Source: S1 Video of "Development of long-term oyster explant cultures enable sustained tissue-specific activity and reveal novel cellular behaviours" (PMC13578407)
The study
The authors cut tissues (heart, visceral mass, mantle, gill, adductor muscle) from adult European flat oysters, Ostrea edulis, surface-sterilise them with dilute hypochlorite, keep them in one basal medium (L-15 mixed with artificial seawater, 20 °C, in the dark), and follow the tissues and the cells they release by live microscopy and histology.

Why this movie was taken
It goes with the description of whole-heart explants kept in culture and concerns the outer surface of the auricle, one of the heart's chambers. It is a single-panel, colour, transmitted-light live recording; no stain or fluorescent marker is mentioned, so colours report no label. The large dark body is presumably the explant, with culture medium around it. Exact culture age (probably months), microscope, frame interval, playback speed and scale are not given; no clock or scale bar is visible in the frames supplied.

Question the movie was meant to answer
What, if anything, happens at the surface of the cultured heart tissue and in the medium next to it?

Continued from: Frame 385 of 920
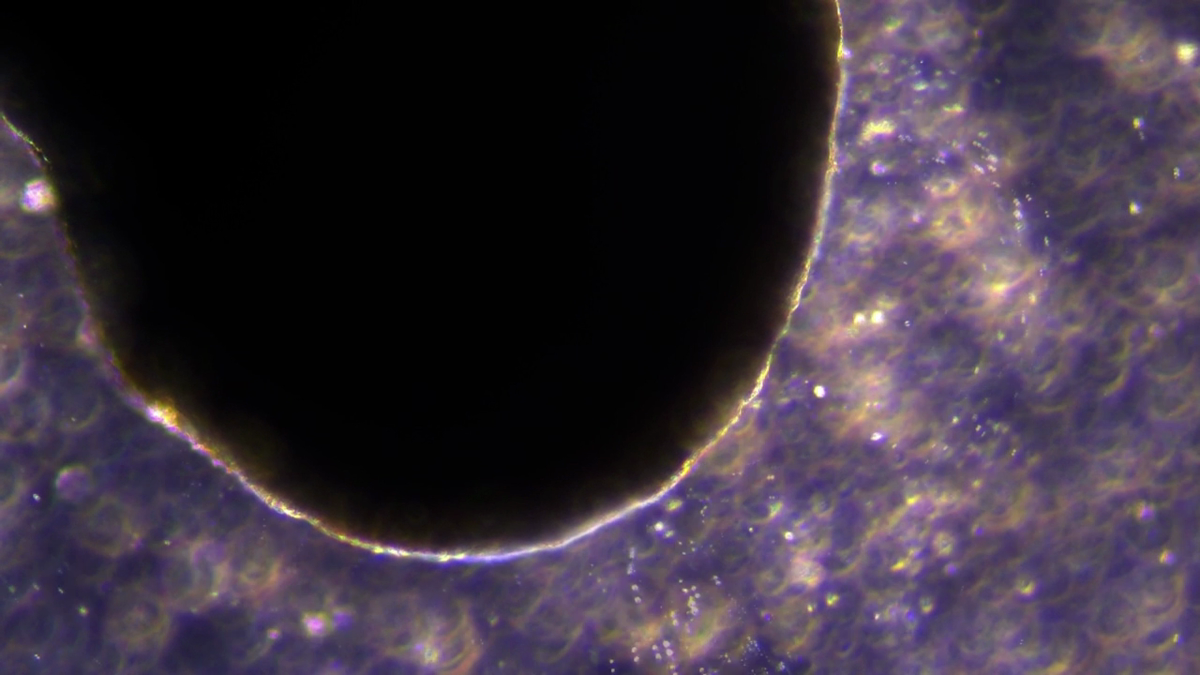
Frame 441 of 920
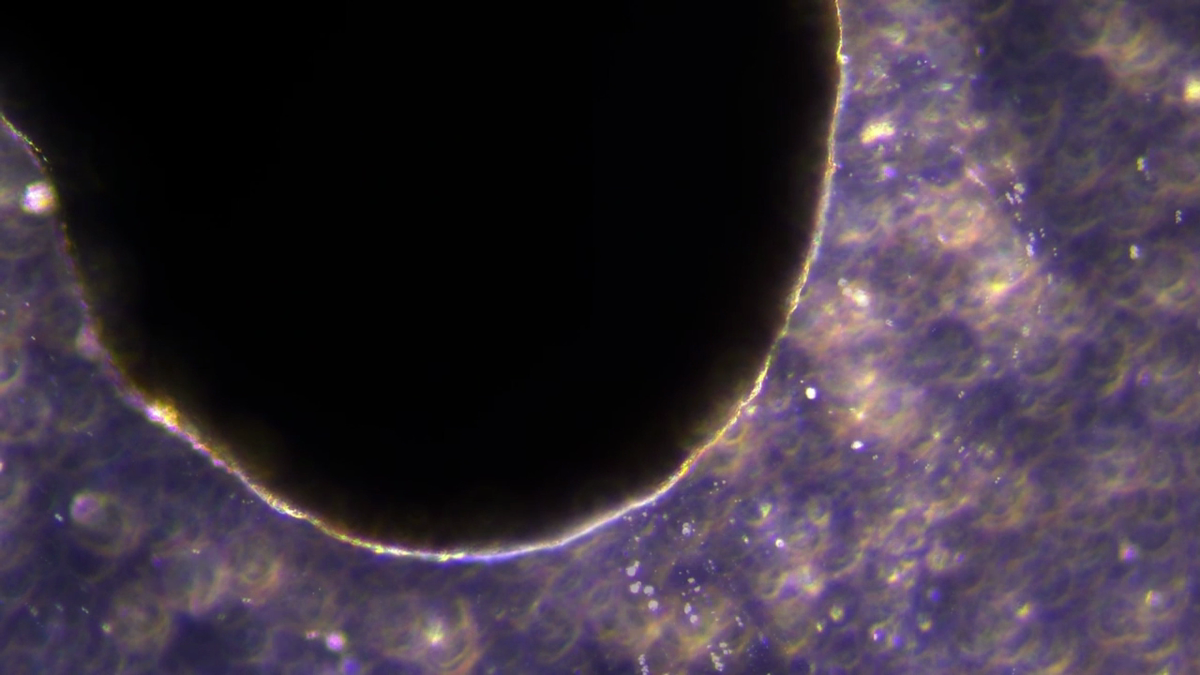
The near-wall current now picks up the pair of bright bodies on the mid-flank, and the way it moves them suggests that fluid runs faster closer to the auricle. Having closed on each other, the two bodies hardly shift at first, then move together up and toward the wall. Both speed up as they approach, and the one nearer the tissue is always faster, so the pair tilts and the leading body begins to smear into overlapping images. A shear that strengthens toward the tissue would fit a driver at the surface, such as ciliated epithelium, but one pair is thin evidence, a depth difference could mimic it, and no cilia are resolved.

Just below, two single bodies edge inward, one of them also toward the stream, consistent with the split in the incoming flow. The outer string keeps bending and distant bodies pass on together toward the lower flank. Across the stream, a large blurred body and smaller ones move outward and toward it, while rounded bodies, perhaps haemocytes, still occupy the stream's base. The wall neither contracts nor visibly sheds cells.

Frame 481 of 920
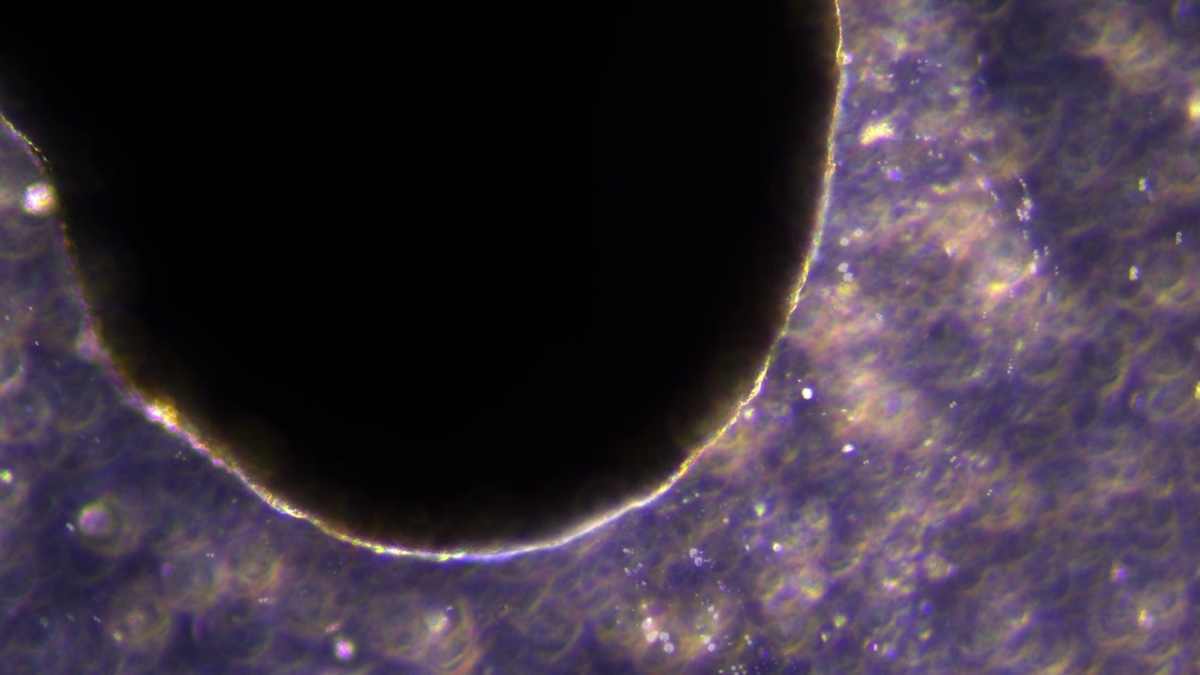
The rising current along the auricle's mid-flank sweeps the tilting pair past the wall, and their speed shows that fluid runs fastest close to the tissue. The four round shapes that come to line the wall are these two bodies, each caught twice. The leading one covered less than half its own diameter between successive images when the flow first took it, and about three diameters now that it passes nearest the surface. It then turns outward, and the second follows the same path and speeds up in turn. Still or weakly stirred fluid should be slowest against a wall, so acceleration toward the surface favours a driver on the surface, such as ciliated epithelium. No cilia are resolved, and convection is not excluded.

Farther out, the string still bends and the distant bodies pass on together by nearly equal distances, which fits passive carriage, while the two single bodies lower down edge inward.

At the stream's base, a cluster travels outward and sharpens as other bodies occupy the space near the margin, so the stream continues to be supplied. Across it, larger bodies also keep moving toward it and outward. The wall remains intact and motionless.

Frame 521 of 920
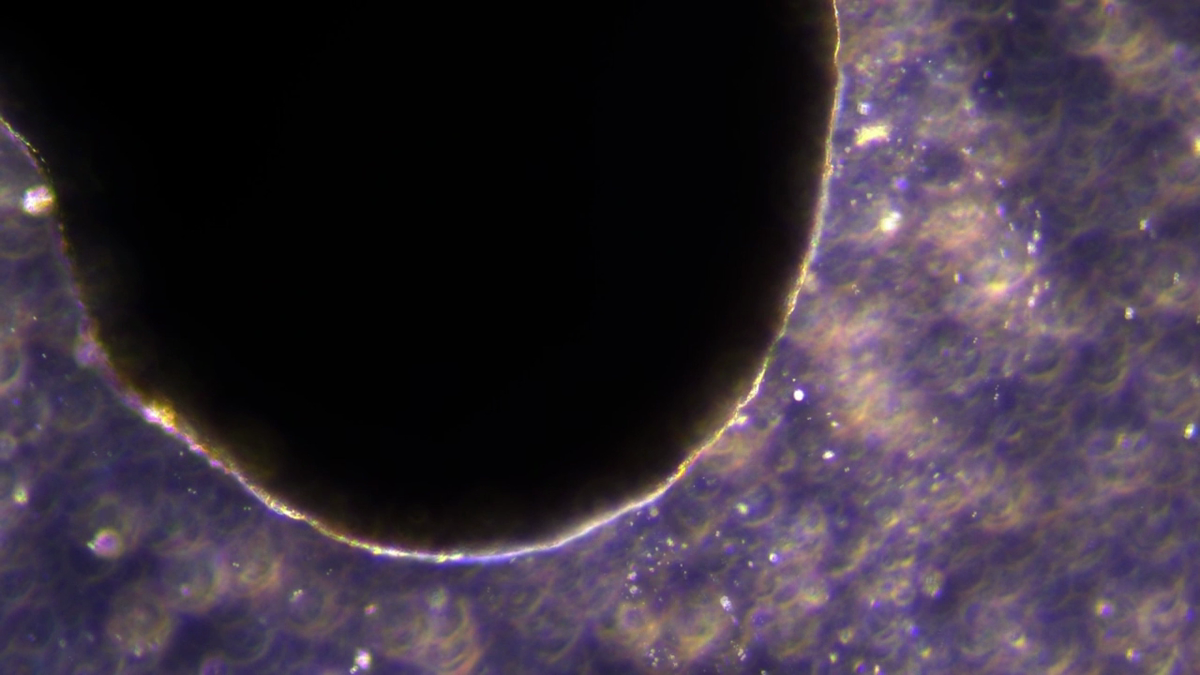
The current along the auricle's mid-flank turns outward here. The two round bodies that had been swept past the wall, perhaps haemocytes, leave it one behind the other and end as one tight, bright clump. Their double images draw together and the follower catches up, so the fluid is slowing as it bends away from the surface. The clump therefore needs no adhesion, although haemocytes do aggregate in bivalves generally. This links the near-wall and outgoing limbs of the eddy more directly than before.

Near the upper flank, a body that had clung to the rim lifts off it and drifts outward and toward the mid-flank, leaving the rim bare. It is the second clinging body to be released into the current. It could be a haemocyte or a loosened surface cell; its tissue of origin is not shown.

Beyond, the string bends and distant bodies pass on together, while of two single bodies lower down, the farther one moves inward faster. The stream has carried off its large cluster, and finer bodies now occupy its base as larger ones keep approaching from across it. The wall remains still and intact, so a ciliated surface stays plausible but unseen, and convection possible.

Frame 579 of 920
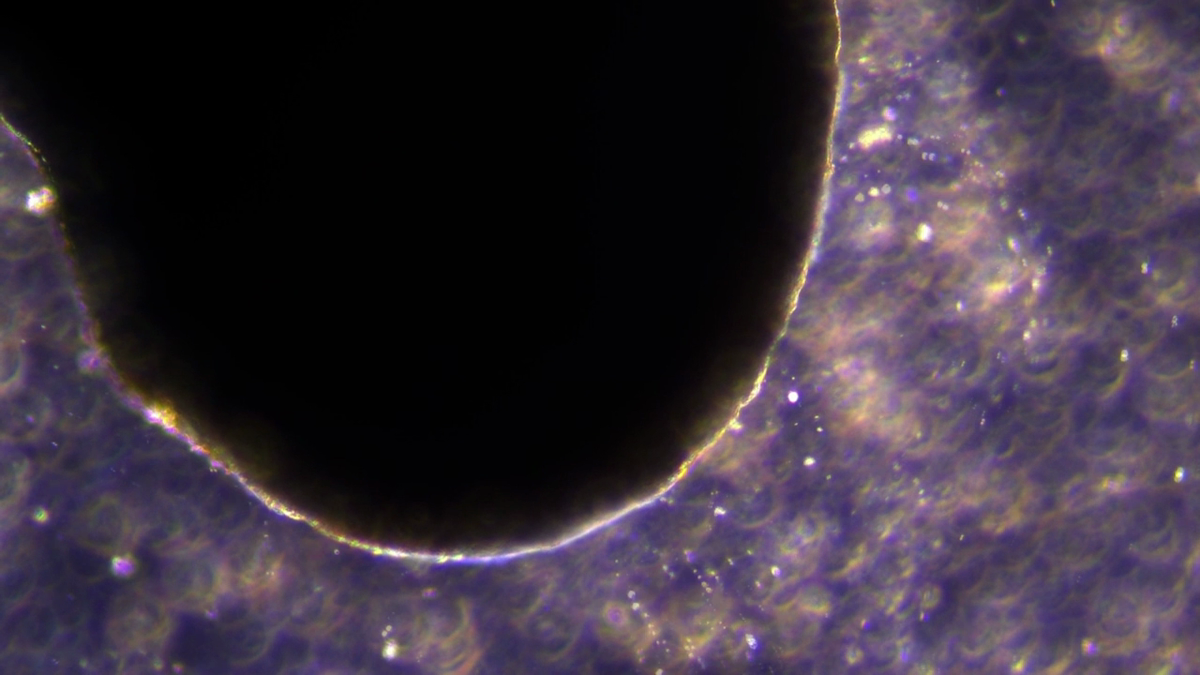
The eddy beside the auricle keeps circulating, and a second batch of bodies now follows the route of the first. Round, cell-sized bodies appear against the mid-flank wall partway through, and similar ones soon lie higher and farther out in a short row behind the clump. The row's brighter middle member is probably an overlap of double images, so it may hold only two cells. None is seen detaching. The clump stays compact as it moves outward and slightly round, which fits slow passive carriage of neighbours as well as haemocytes stuck together.

The distant bodies pass on by nearly equal distances. Of the two single bodies lower on the flank, the farther one again moves inward faster, so flow that heads straight for the wall probably slows there, unlike the flow along it higher up.

Across the stream, bodies head outward and toward it, but the one farthest out now edges back toward the tissue. The outgoing stream may therefore draw in fluid from that side too. With the wall still and intact, such steady circulation suits ciliated epithelium, but no cilia are resolved and convection remains possible.

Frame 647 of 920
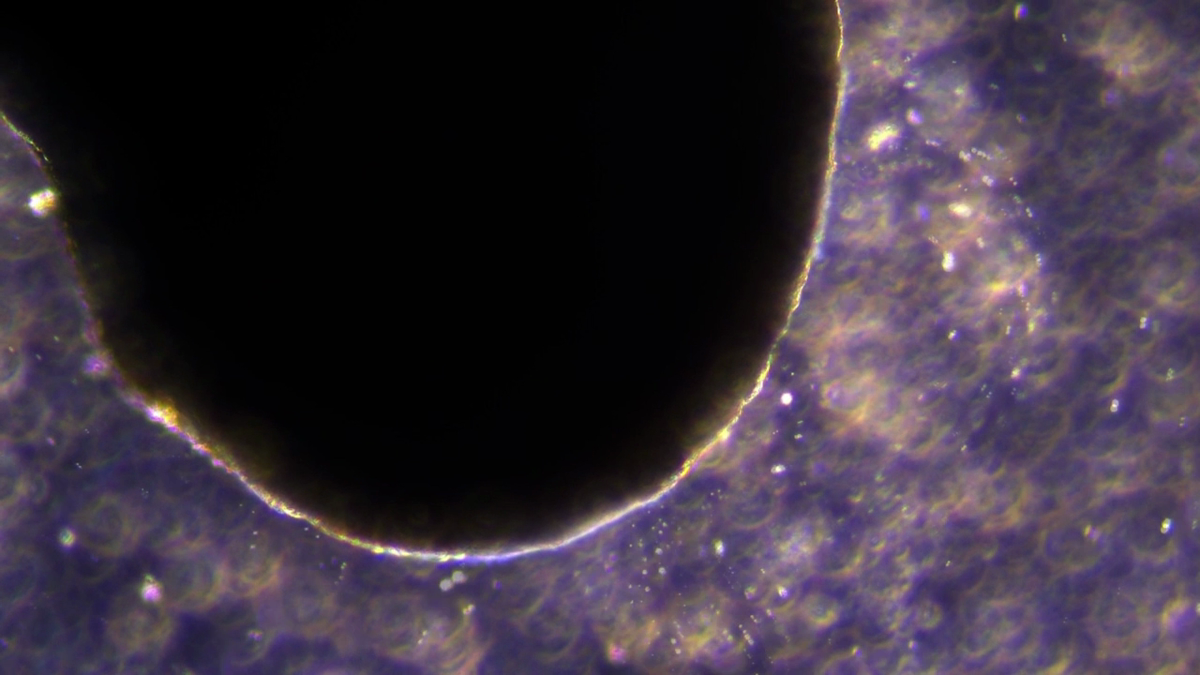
The auricle's lower wall now appears to draw fluid in on the far side of the stream too. A single large body, or small tight aggregate, heads for the margin with finer bodies beside it and roughly doubles its speed as it nears. Its double image opens from one drawn-out shape into two separate outlines, so the two round bodies beside the wall at the end are this one body caught twice. I earlier took these bodies to be leaving outward. Larger bodies farther back still move outward and toward the stream, so this side probably has its own turning flow. Speeding up toward the wall, as on the mid-flank, strengthens the case for a surface pump such as ciliated epithelium, though no cilia are resolved and convection remains possible.

Off the mid-flank, the second batch closes from a short row into a compact clump, as the first did. The closing again marks slower flow, because double images draw together and followers catch up; adhesion need not be involved. This batch travels farther than the first clump, which is turning ahead. The wall stays still, with no visible shedding.

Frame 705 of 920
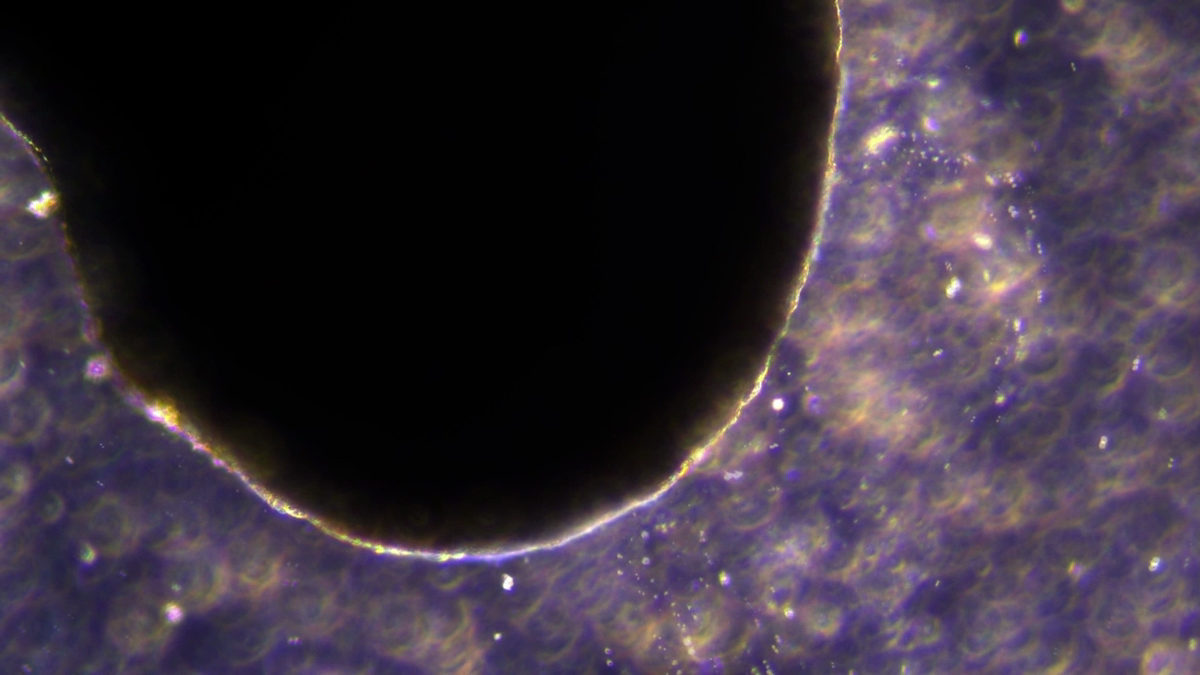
The auricle's surroundings keep circulating, and the inflow on the far side of the stream now turns at the wall. The large body that had neared the margin slides along it toward the stream's base, quickly at first, then almost stalls. Its double image collapses into one sharp outline as it stops, so this is one body slowing rather than several bunching. Fluid that drives along the wall and then halts before the stream suggests that it meets other fluid there and must turn away.

At the upper flank, a new line of fine bodies builds up beside the bright body that has stayed there since the start, and arcs outward to join the string ahead. They pass the bright body, which hardly moves, so it probably lies at another depth or is held in place. Their origin is not resolved, so they may be recirculated rather than shed. Both flank clumps now turn along the flank, and the distant bodies still pass on together.

The wall stays still and intact. Turning along the surface suits ciliated epithelium, but no cilia are resolved and convection remains possible.

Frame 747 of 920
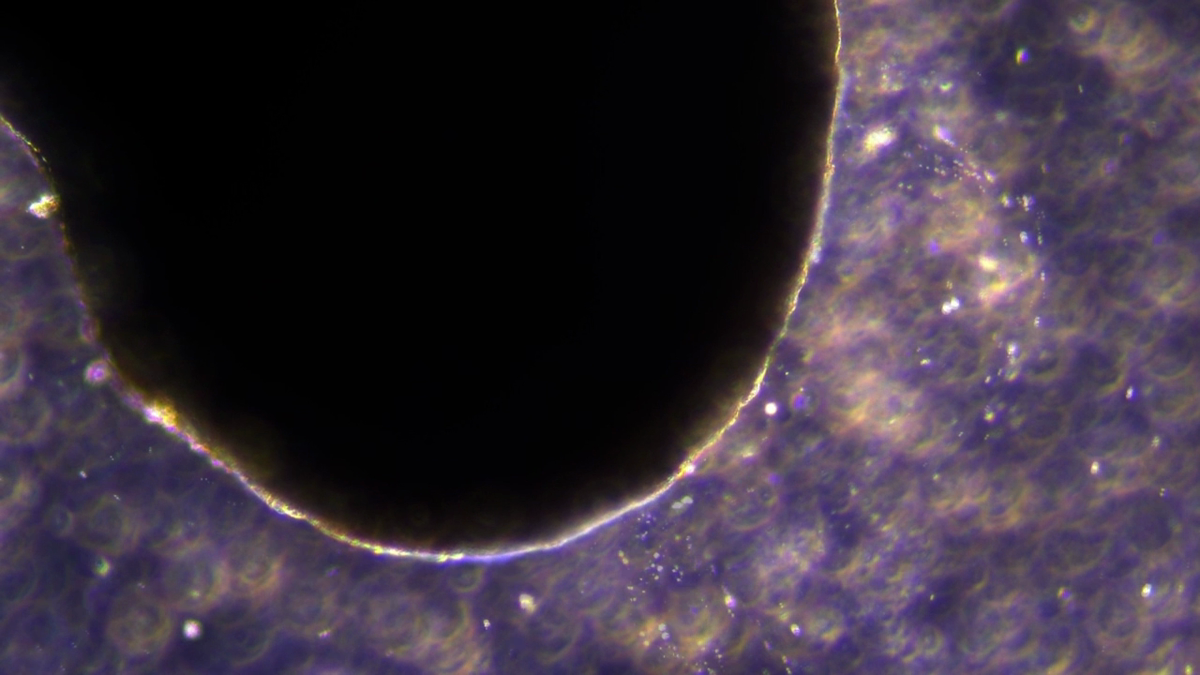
The inflow that turned at the auricle's lower wall now leaves again, so the far side of the stream probably has its own eddy. The large body that had almost stalled by the margin moves outward and toward the stream, slowly at first, then faster, and blurs as it goes. A smaller body behind it edges toward the tissue, following the earlier inward route. From the flank gap, a body drawn out by its motion slides along the wall to the stream's base, where small bodies have packed together, so both sides still feed the stream.

At the upper flank, a cell-sized body shows against the rim partway through, then moves off it and overlaps in view with the stationary bright body. It could be a haemocyte or shed cell, but may simply have been carried along the wall; detachment is not resolved, nor is adhesion to the bright body. Fine bodies keep arcing outward, and both clumps pass on toward the lower flank. This steady paired turning suits ciliated epithelium on a still, intact wall, but convection could also make paired eddies.

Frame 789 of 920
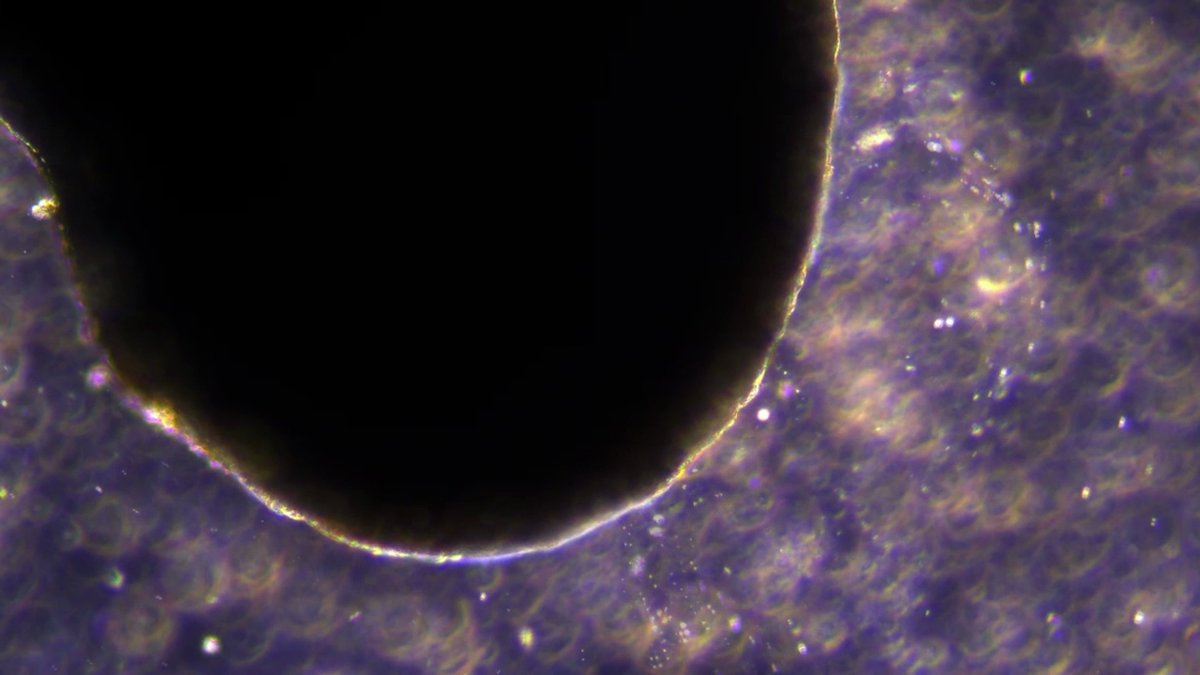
Round bodies beside the auricle now separate as well as draw together, which weakens the idea that the clumps are haemocytes firmly stuck together. Off the mid-flank, a compact bright clump opens into two distinct round, cell-sized bodies while moving on slightly inward. They part across their direction of travel, so these are two cells and not one caught twice. Loosely grouped or merely overlapping cells would do this when the flow turns them, though a weak attachment is not excluded.

At the upper flank, a body comes into view just outside the stationary bright body and follows the outward arc, caught twice as it moves. It is probably the body that had just overlapped the bright one in view, in which case it was passing, not adhering. Its origin is unresolved.

Below, the drawn-out body near the wall apparently turns outward into the stream as the earlier packed group leaves. Across the stream, the large body that had stalled travels steadily away while a small body continues inward, so the paired circulation persists beside a still, intact wall. Ciliated epithelium could maintain it, but no cilia are resolved, and convection remains possible.

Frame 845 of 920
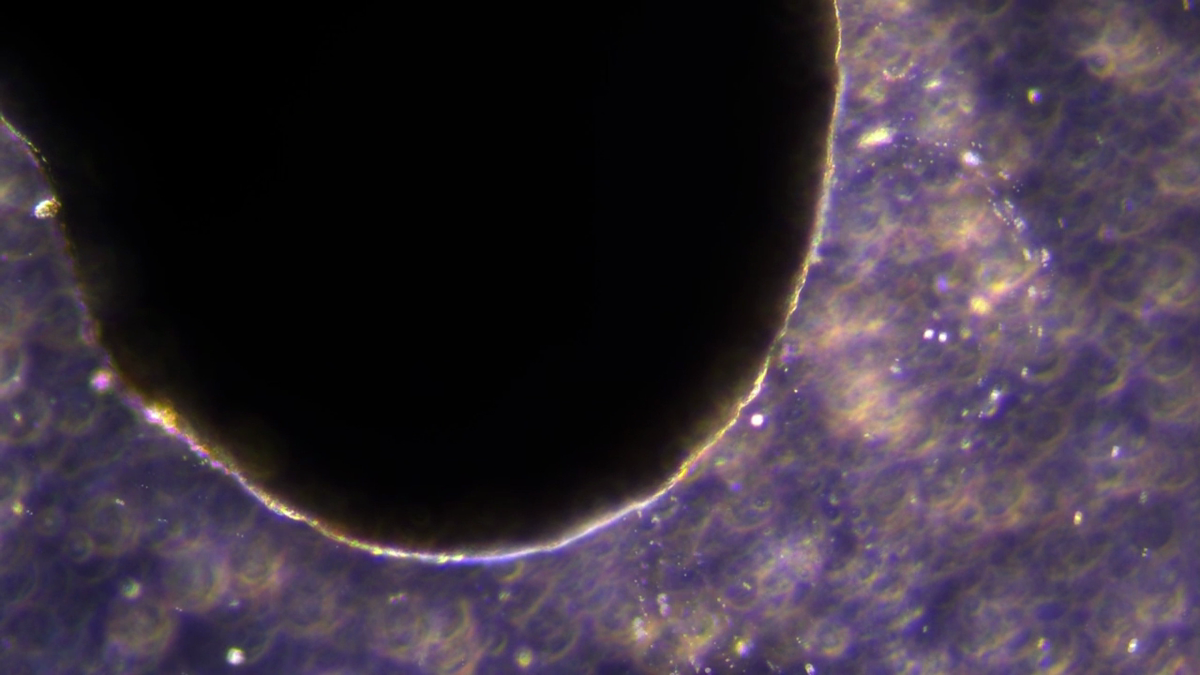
The incoming current visibly divides at the auricle's lower flank, the clearest sign yet of the split inferred earlier. Of two neighbouring bodies beside the wall, the blurred one climbs along it, while the sharp round one just below edges inward and slightly toward the stream's base. Higher up, a small spot also appears to creep up the rim, as an earlier spot did before it lifted off near there.

Farther out, the two bodies from the opened clump move inward together. They separate slightly more as the outer one travels faster, so they are probably separate cells, perhaps haemocytes, carried through shear. Meanwhile the sharp body on the upper arc slows and draws level with a blurred one ahead of it, so that the two overlap as one bright spot, with a new line of fine bodies following. They differ in focus, so they probably lie at different depths and are not joined.

Below, the stream carries its bodies outward and its base thins, while bodies across it still move outward and toward it. The wall stays still and intact. Opposite flows starting at one place on the surface suit ciliated epithelium, but no cilia are resolved, and a convective current striking the wall would also divide.

